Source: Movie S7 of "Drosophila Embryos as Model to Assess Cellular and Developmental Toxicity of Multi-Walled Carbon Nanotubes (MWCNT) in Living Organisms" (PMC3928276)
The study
The authors inject multi-walled carbon nanotubes into early Drosophila embryos and use live imaging and staining to test whether the nanotubes affect cells and development.

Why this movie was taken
It is one of a set comparing embryos injected with solvent only, unlabelled nanotubes or dye-labelled nanotubes. Here 1 mg/ml nanotubes labelled with the lipophilic dye DiI (red), in 10% DMSO/water, were injected into the syncytial blastoderm, the stage when nuclei share one cytoplasm. Nuclei carry YFP-tagged histone (green; GAL4-V2h/UAS-YFP::HistoneH2), which marks chromosomes. Single panel, live confocal; the right side of the embryo is the injected side, and the other half serves as comparison. Recording starts 15 min after injection, one frame every 30 s, stated to cover 90 min (the file has 144 frames, some repeated, so timing is approximate). Scale bar 10 µm.

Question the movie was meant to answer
Do the injected nanotubes affect nuclear divisions, and where do they lie relative to the nuclei?

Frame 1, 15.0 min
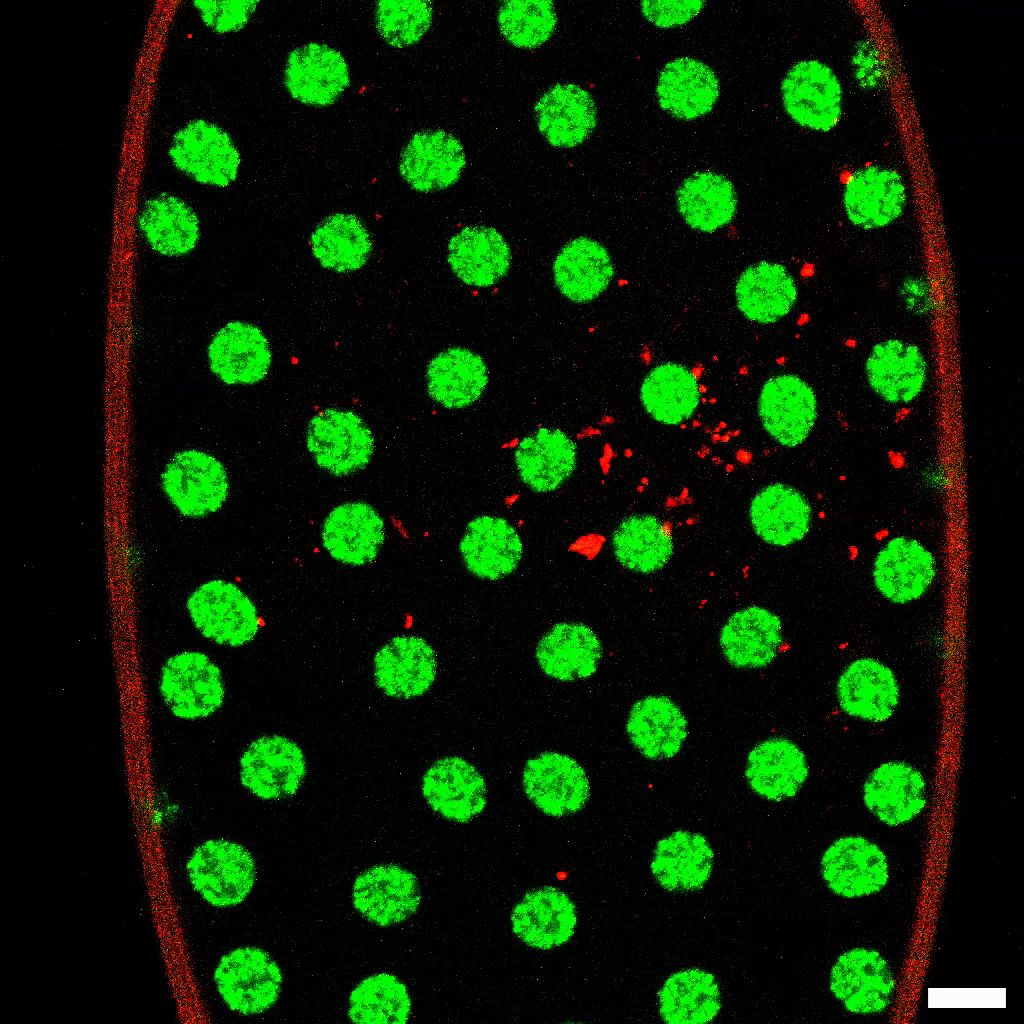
This is a syncytial Drosophila embryo, in which nuclei share one cytoplasm and divide just beneath the surface without cytokinesis. In normal embryos, maternal stores drive rapid cycles that alternate directly between DNA replication and mitosis, sweep across the embryo in near-synchronous waves and lengthen as the blastoderm approaches cellularization. Centrosomes, microtubules and cortical actin keep neighbouring nuclei and spindles apart. Foreign particles in this shared cytoplasm could therefore meet chromosomes and spindles directly, with no plasma membrane in between. The experiment asks whether nanotubes disturb these divisions, with the less loaded half as an internal comparison.

The nuclei are probably just leaving interphase: they are still round, about 8 µm across, but histone-YFP is coarsely mottled with dark gaps, as when chromosomes begin to condense in early prophase. No separate chromosomes or metaphase plates are visible yet. Their wide spacing, about 14 µm between neighbours, suggests an early blastoderm cycle, probably 10 or 11. DiI-labelled nanotubes form clumps of varied size, densest among nuclei on the injected side, with scattered specks beyond. They lie mainly in the cytoplasm between nuclei. Several touch nuclear edges, but slight overlap in one optical plane cannot establish entry. Nuclei beside the clumps match distant ones in size and chromatin texture, so no defect is evident yet. The vitelline envelope's outline may reflect autofluorescence or adsorbed dye.

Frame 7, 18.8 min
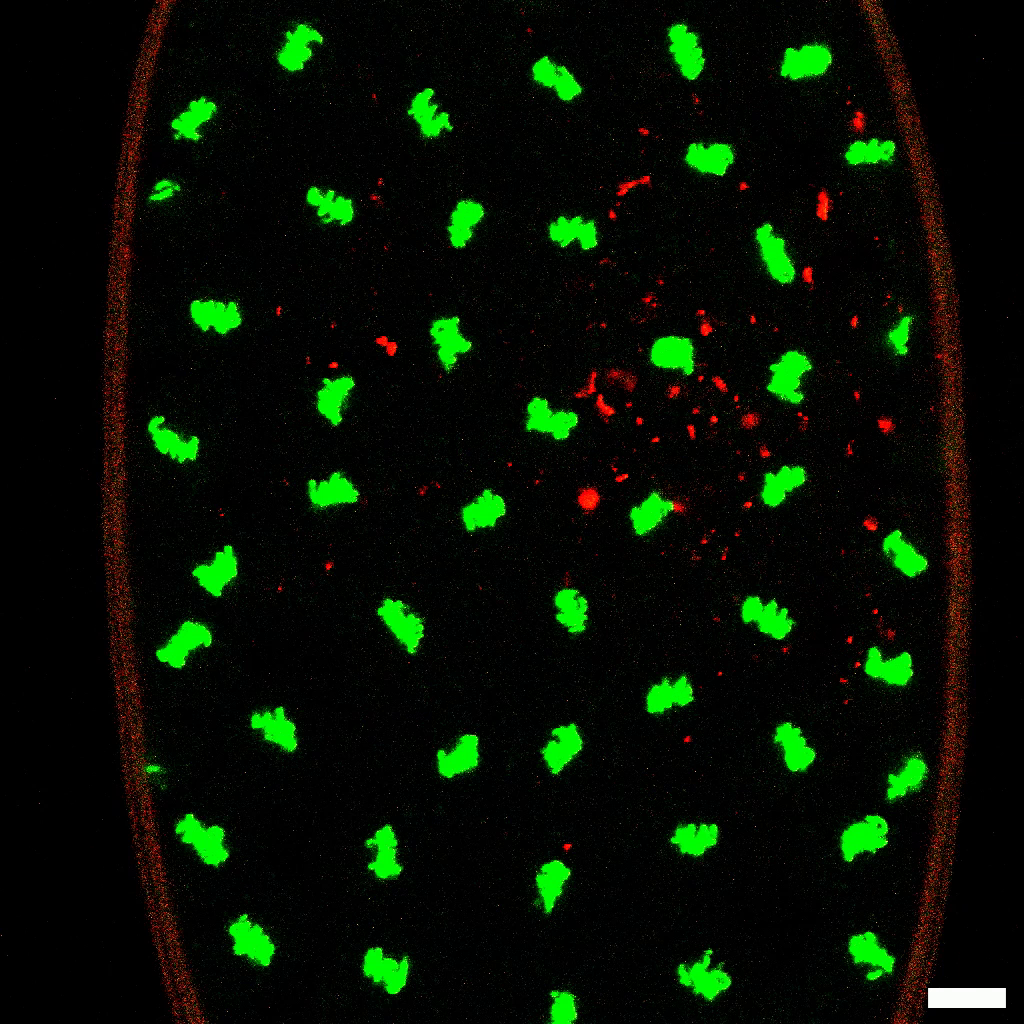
The nuclei have entered mitosis together and now mostly hold their chromosomes at metaphase. Condensation was already starting at the outset: within one frame the mottled histone-YFP resolved into coarse threads, then ragged prometaphase clusters, then compact bars 5–7 µm long. Cdk1–cyclin B presumably drives this condensation and the partial breakdown of the nuclear envelope, letting microtubules align the chromosomes. Most plates appear edge-on, so their unseen spindles probably lie parallel to the surface, pointing in varied directions.

Nuclei beside the nanotubes condense and align in step with distant ones, so the nanotubes have not blocked mitotic entry or congression. One plate near the densest clumps looks broader, perhaps because it is tilted; a local alignment problem cannot be excluded. Most clumps remain between the plates, though one touches a plate's edge. Nuclei and many clumps shift several micrometres together while the vitelline envelope stays put, suggesting that cytoplasmic movement carries both. Chromosome segregation is the next test.

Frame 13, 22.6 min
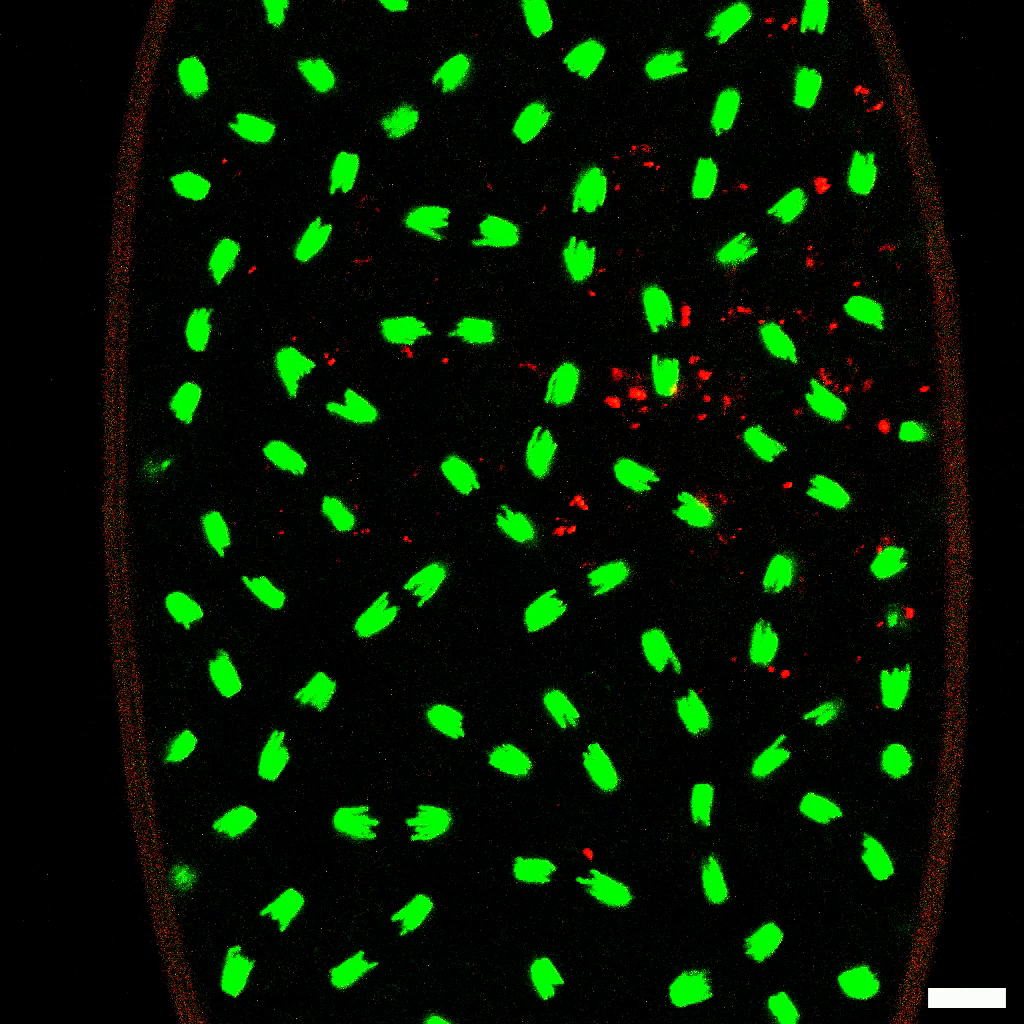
The nuclei have gone through anaphase: the plates held for about the first minute, then sister chromatids parted quickly, and most daughter sets now lie about 9 µm apart. APC/C presumably triggered cohesin cleavage while kinetochore microtubules shortened and spindles elongated. The daughters' frayed ends face their sisters because chromosome arms trail behind the leading centromeres.

Onset came slightly earlier toward the embryo's ends and margins than in its middle. Separation briefly lagged near the nanotubes, but also in clump-free central nuclei, which fits a mitotic wave better than local toxicity.

The broad plate among the densest clumps also split into two compact daughters, making tilt likelier than failed alignment. Most sisters separated without visible lagging chromosomes or bridges. Clumps shifted and changed shape, and some now touch the daughters' outer ends; spindle asters or cytoplasmic flow may have moved them. The slight overlap still cannot show nanotubes within chromatin.

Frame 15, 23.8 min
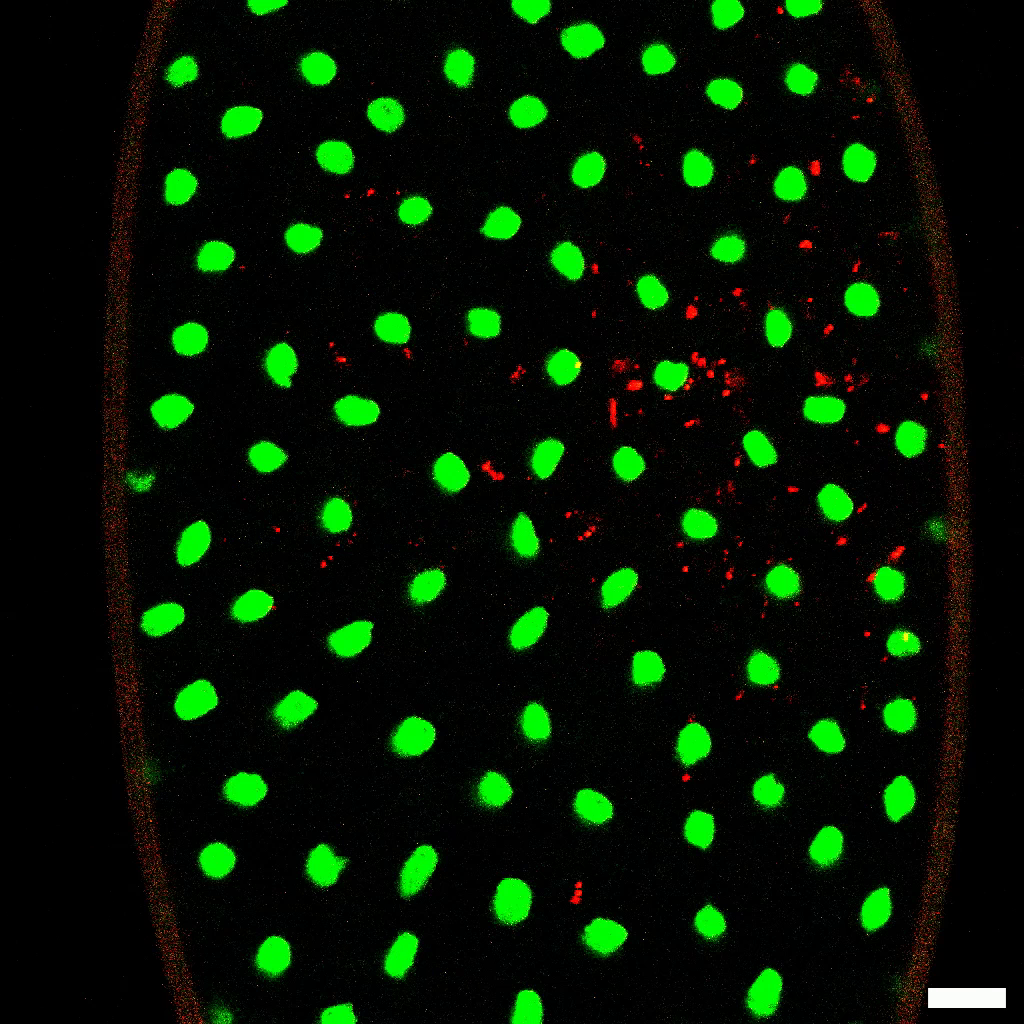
The nuclei are now in telophase: the frayed anaphase chromosomes have drawn together into smooth ovals, most of the change taking only about half a minute, and the ovals then rounded and widened. Falling Cdk1 activity probably lets the nuclear envelope reassemble and chromatin begin to loosen, though a few nuclei show only a hint of mottling. Clearly paired sisters have moved from about 8–9 µm to 11–12 µm apart, probably through continued spindle elongation and aster-driven spacing, which keeps the new nuclei from colliding.

Nuclei among the densest clumps round up in step with the rest. The few remaining pointed tails are mostly on nuclei far from the clumps, so they are more likely late-retracting arms than nanotube damage.

Clumps keep shifting between nuclei. One speck now lies within a marginal nucleus's outline, after neighbouring a clump as that nucleus came into focus. The reforming envelope might have trapped it, but a speck just above or below would look identical.

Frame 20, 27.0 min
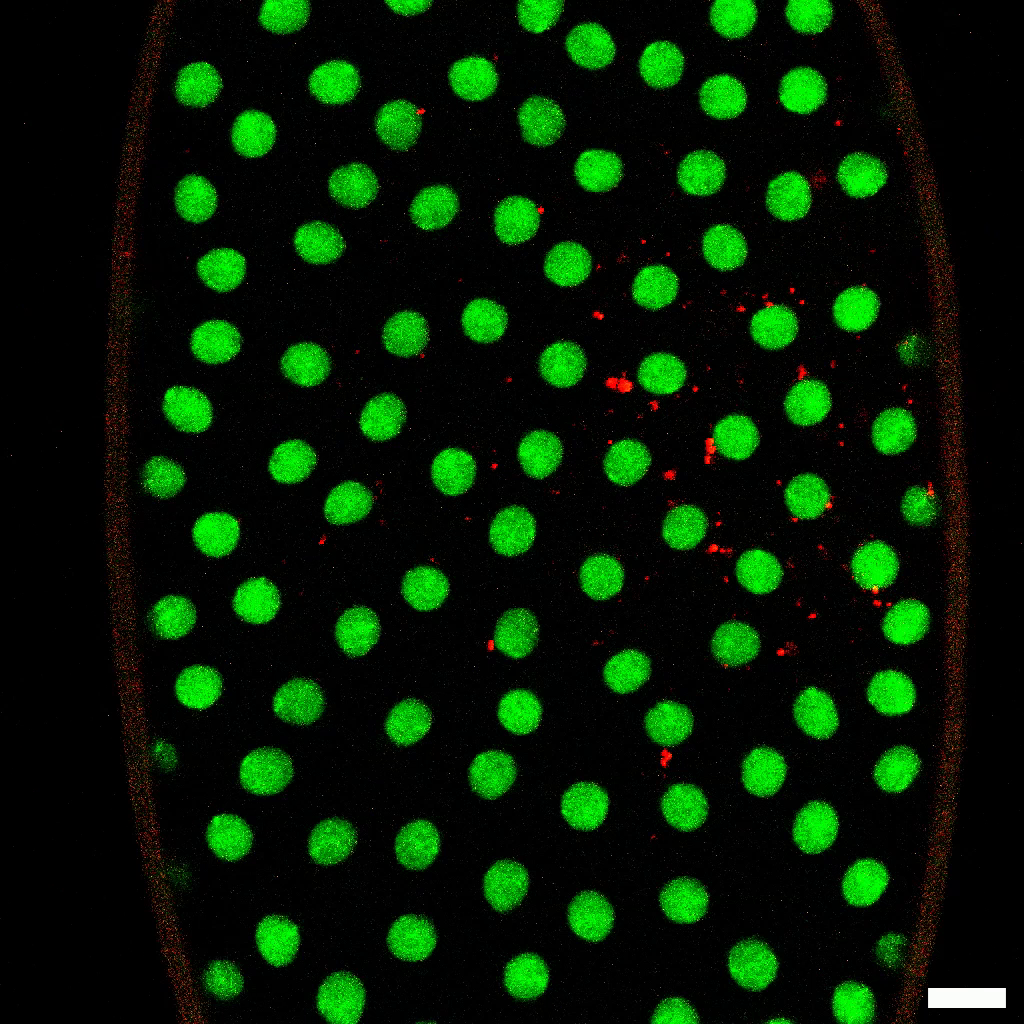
The nuclei have left mitosis and re-entered interphase. Compact, bright ovals swelled into round nuclei about 6 µm across, while histone-YFP became dimmer and more even as chromatin spread through a larger volume. Dark chromatin-poor pockets appeared early and mostly filled in by about 26.3 min, probably gaps between chromosome masses closing as chromatin decondensed. The reformed envelope's protein import probably drives the swelling; in early embryos, replication resumes almost at once, without G1.

Nuclei drift back toward mid-embryo, unevenly: those toward one end move about 1.5–3.5 µm, those at the other end mostly under 1.5 µm, and both margins move inward by 1–2 µm. This resembles the recoil known to follow anaphase spreading, probably driven by cortical and cytoskeletal forces.

Nuclei beside nanotubes round up, decondense and enlarge like distant ones, so mitotic exit looks unaffected. Clumps still lie mainly between or against nuclei; fewer are in focus. The speck over the marginal nucleus disappeared as that nucleus expanded, weakening the case for entrapment, though it could have left the optical plane.

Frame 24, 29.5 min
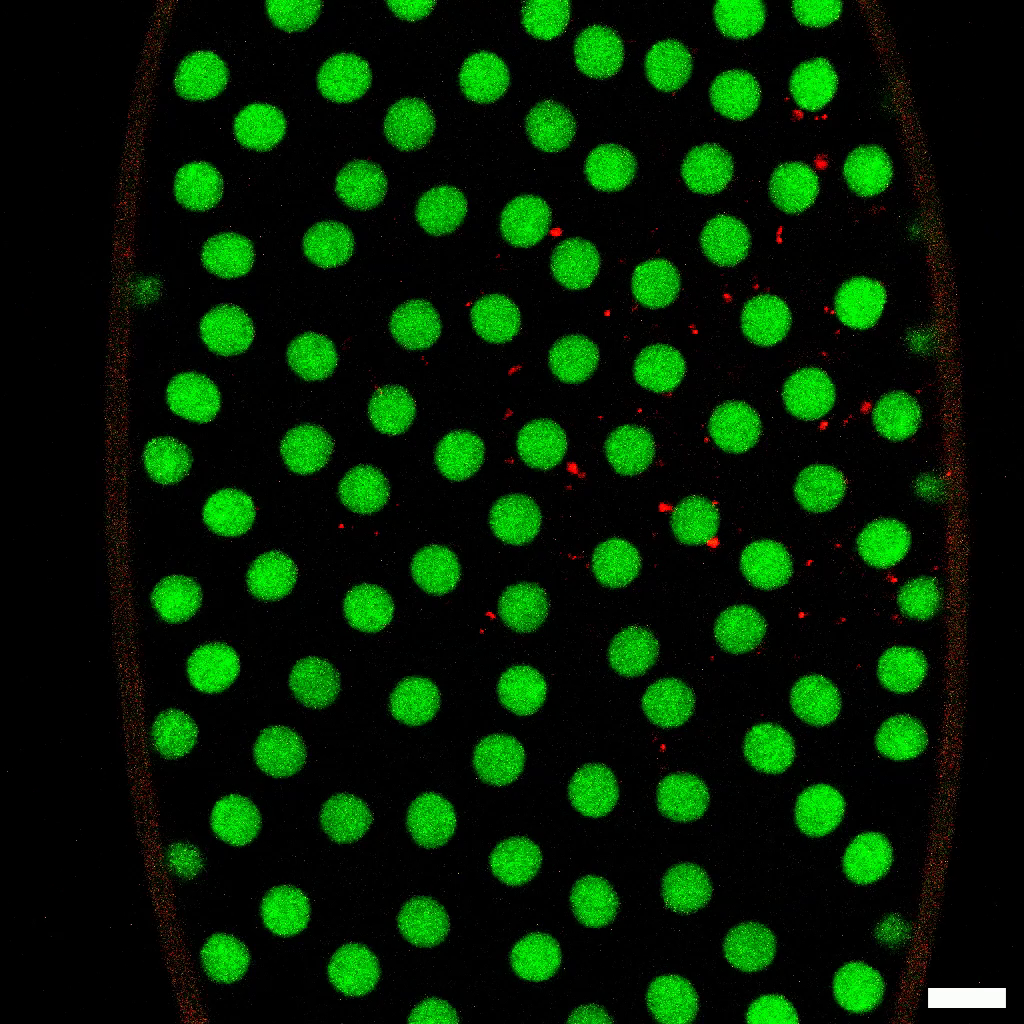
The nuclei are growing in early interphase, presumably replicating DNA already. They have become rounder and widened from about 6 to 6.5 µm, roughly a quarter more volume. Histone-YFP is now almost even within each nucleus, indicating well-dispersed chromatin, with continued nuclear import probably driving the swelling.

The post-mitotic recoil is dying out. Nuclei toward one end drifted another 2–4 µm toward mid-embryo, mostly in the first minute or so, while those toward the other end barely moved. Nuclei along the uninjected margin came into focus as some on the injected margin faded, so the cortical layer probably also rolled slightly around the embryo.

Several clumps left the optical plane and others appeared, a faster turnover than the nuclei show, so most are probably loose in flowing cytoplasm. One small clump kept beside its nucleus throughout. A nucleus flanked by two clumps stays round and near-normal in size; it is slightly dim, but so are some clump-free nuclei.

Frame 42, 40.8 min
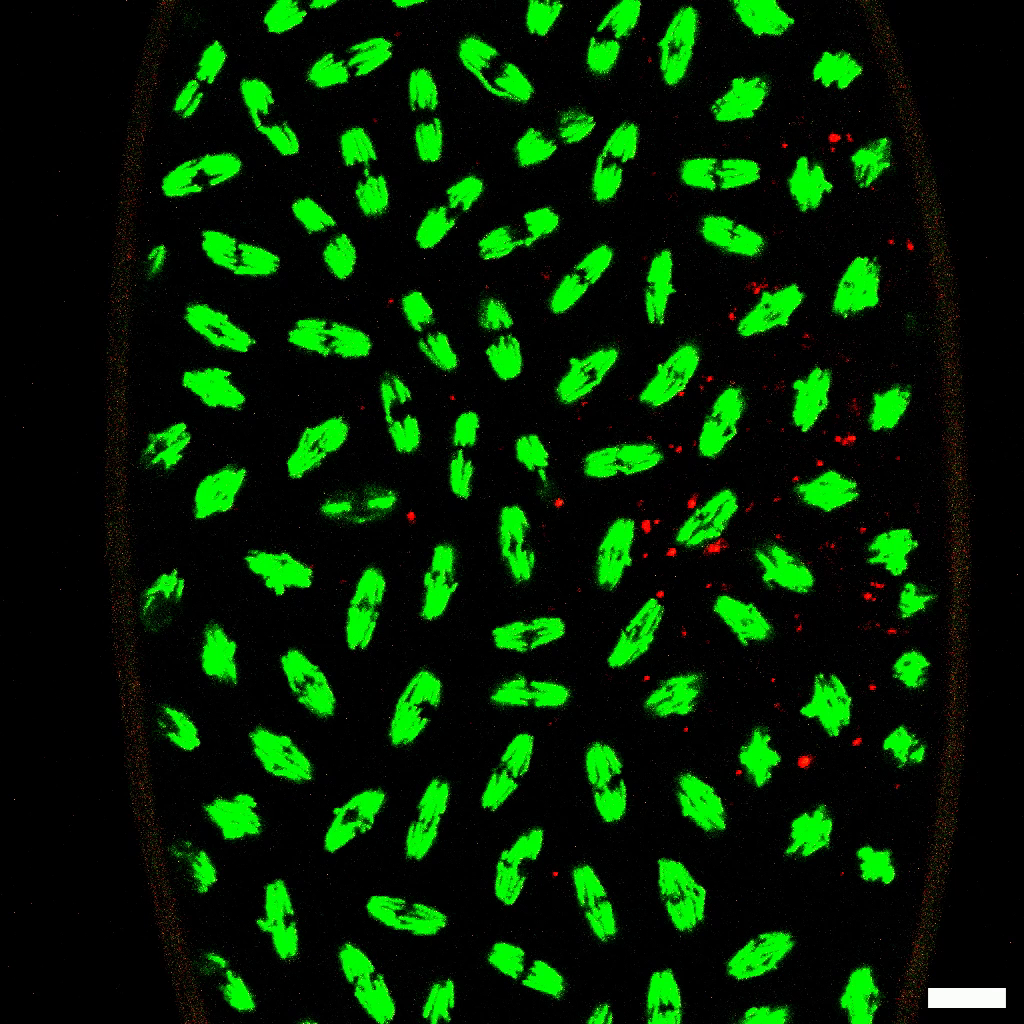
The nuclei have begun another synchronous division and are now in anaphase. After widening by roughly a tenth, they condensed even chromatin into patches, then threads, and had formed plates by about 37 min. The plates held until roughly 39 min, probably while kinetochores finished attaching; sisters then parted rapidly, with arms trailing. Because every sixth stored frame repeats the one before, the labels probably stretch time: at the stated 30 s per distinct image, anaphase to anaphase took about 12.5 min, close to the 12 min typical of cycle 12 at 25°C, so no slowing is evident.

Anaphase is most advanced centrally and toward one end. It lags along both margins, most strongly on the injected one, where some chromosome masses are barely splitting. Some of these laggards have few visible clumps nearby, whereas nuclei touching the largest clumps are already well elongated. That favours a mitotic wave, although a mild regional delay from injection remains possible.

More clumps entered the optical plane during mitosis, still mainly between chromosome sets. Some central figures look dim or one-sided, probably because their spindles tilt or lie deeper. Many arms still overlap, so bridges cannot yet be judged.

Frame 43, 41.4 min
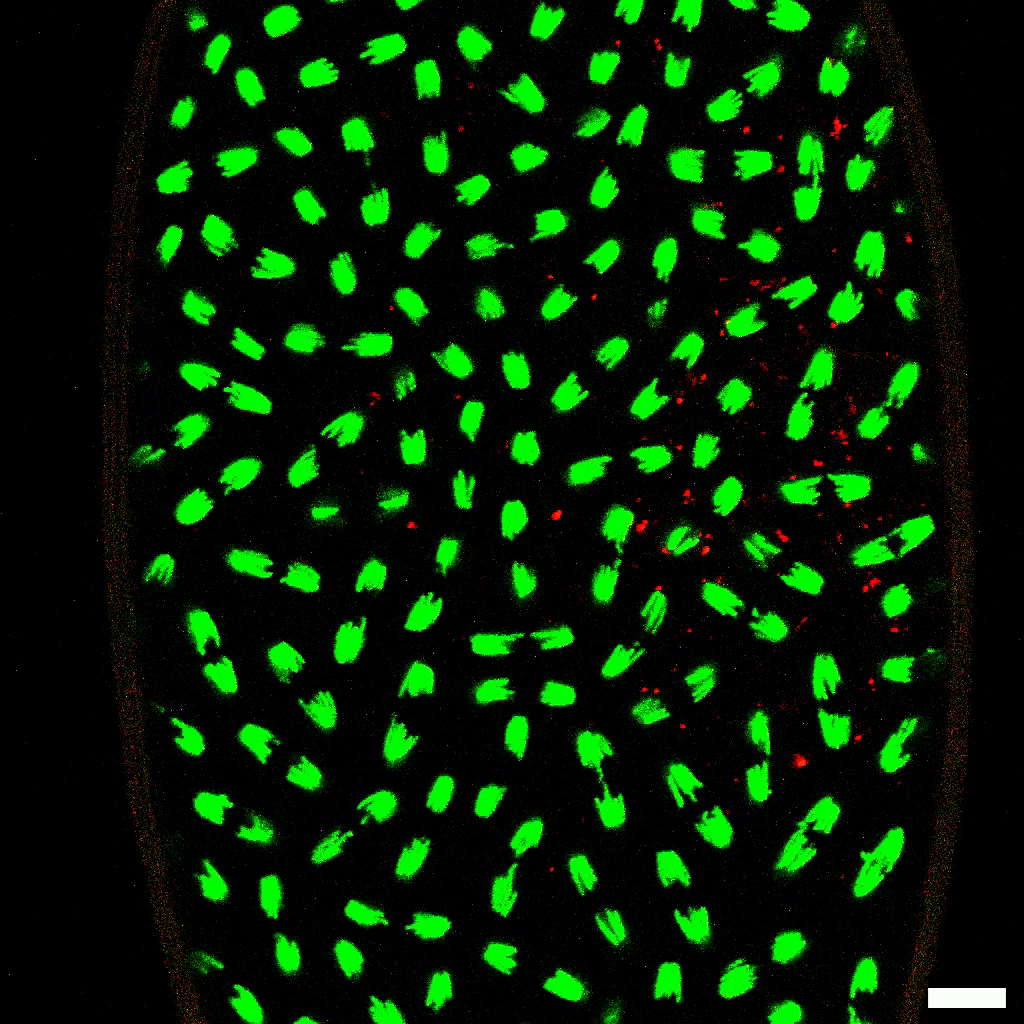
The daughter chromosome sets are moving through mid-to-late anaphase. In about half a minute, sisters in the middle of the embryo went from touching or overlapping to mostly 8–9 µm apart, probably as spindles elongated. Their leading sides are compact and their arms still trail toward the spindle midzone.

The laggards on the injected margin, barely splitting before, have now nearly all parted into sisters about 5–7 µm apart, although one figure near that margin is still joined. Uninjected-margin pairs also trail the middle slightly. So nanotubes did not block anaphase; the lag looks like a mitotic wave, perhaps with a mild regional delay.

Thin histone-YFP threads now link or nearly link several sister pairs. One lies beside a clump, but others are in clump-free cytoplasm, so these are more likely long arms resolving late than nanotube-induced bridges; telophase will test this. A few daughters among the clumps look dim and split, but so do some distant ones, suggesting tilt or depth. Clumps remain mainly between sets.

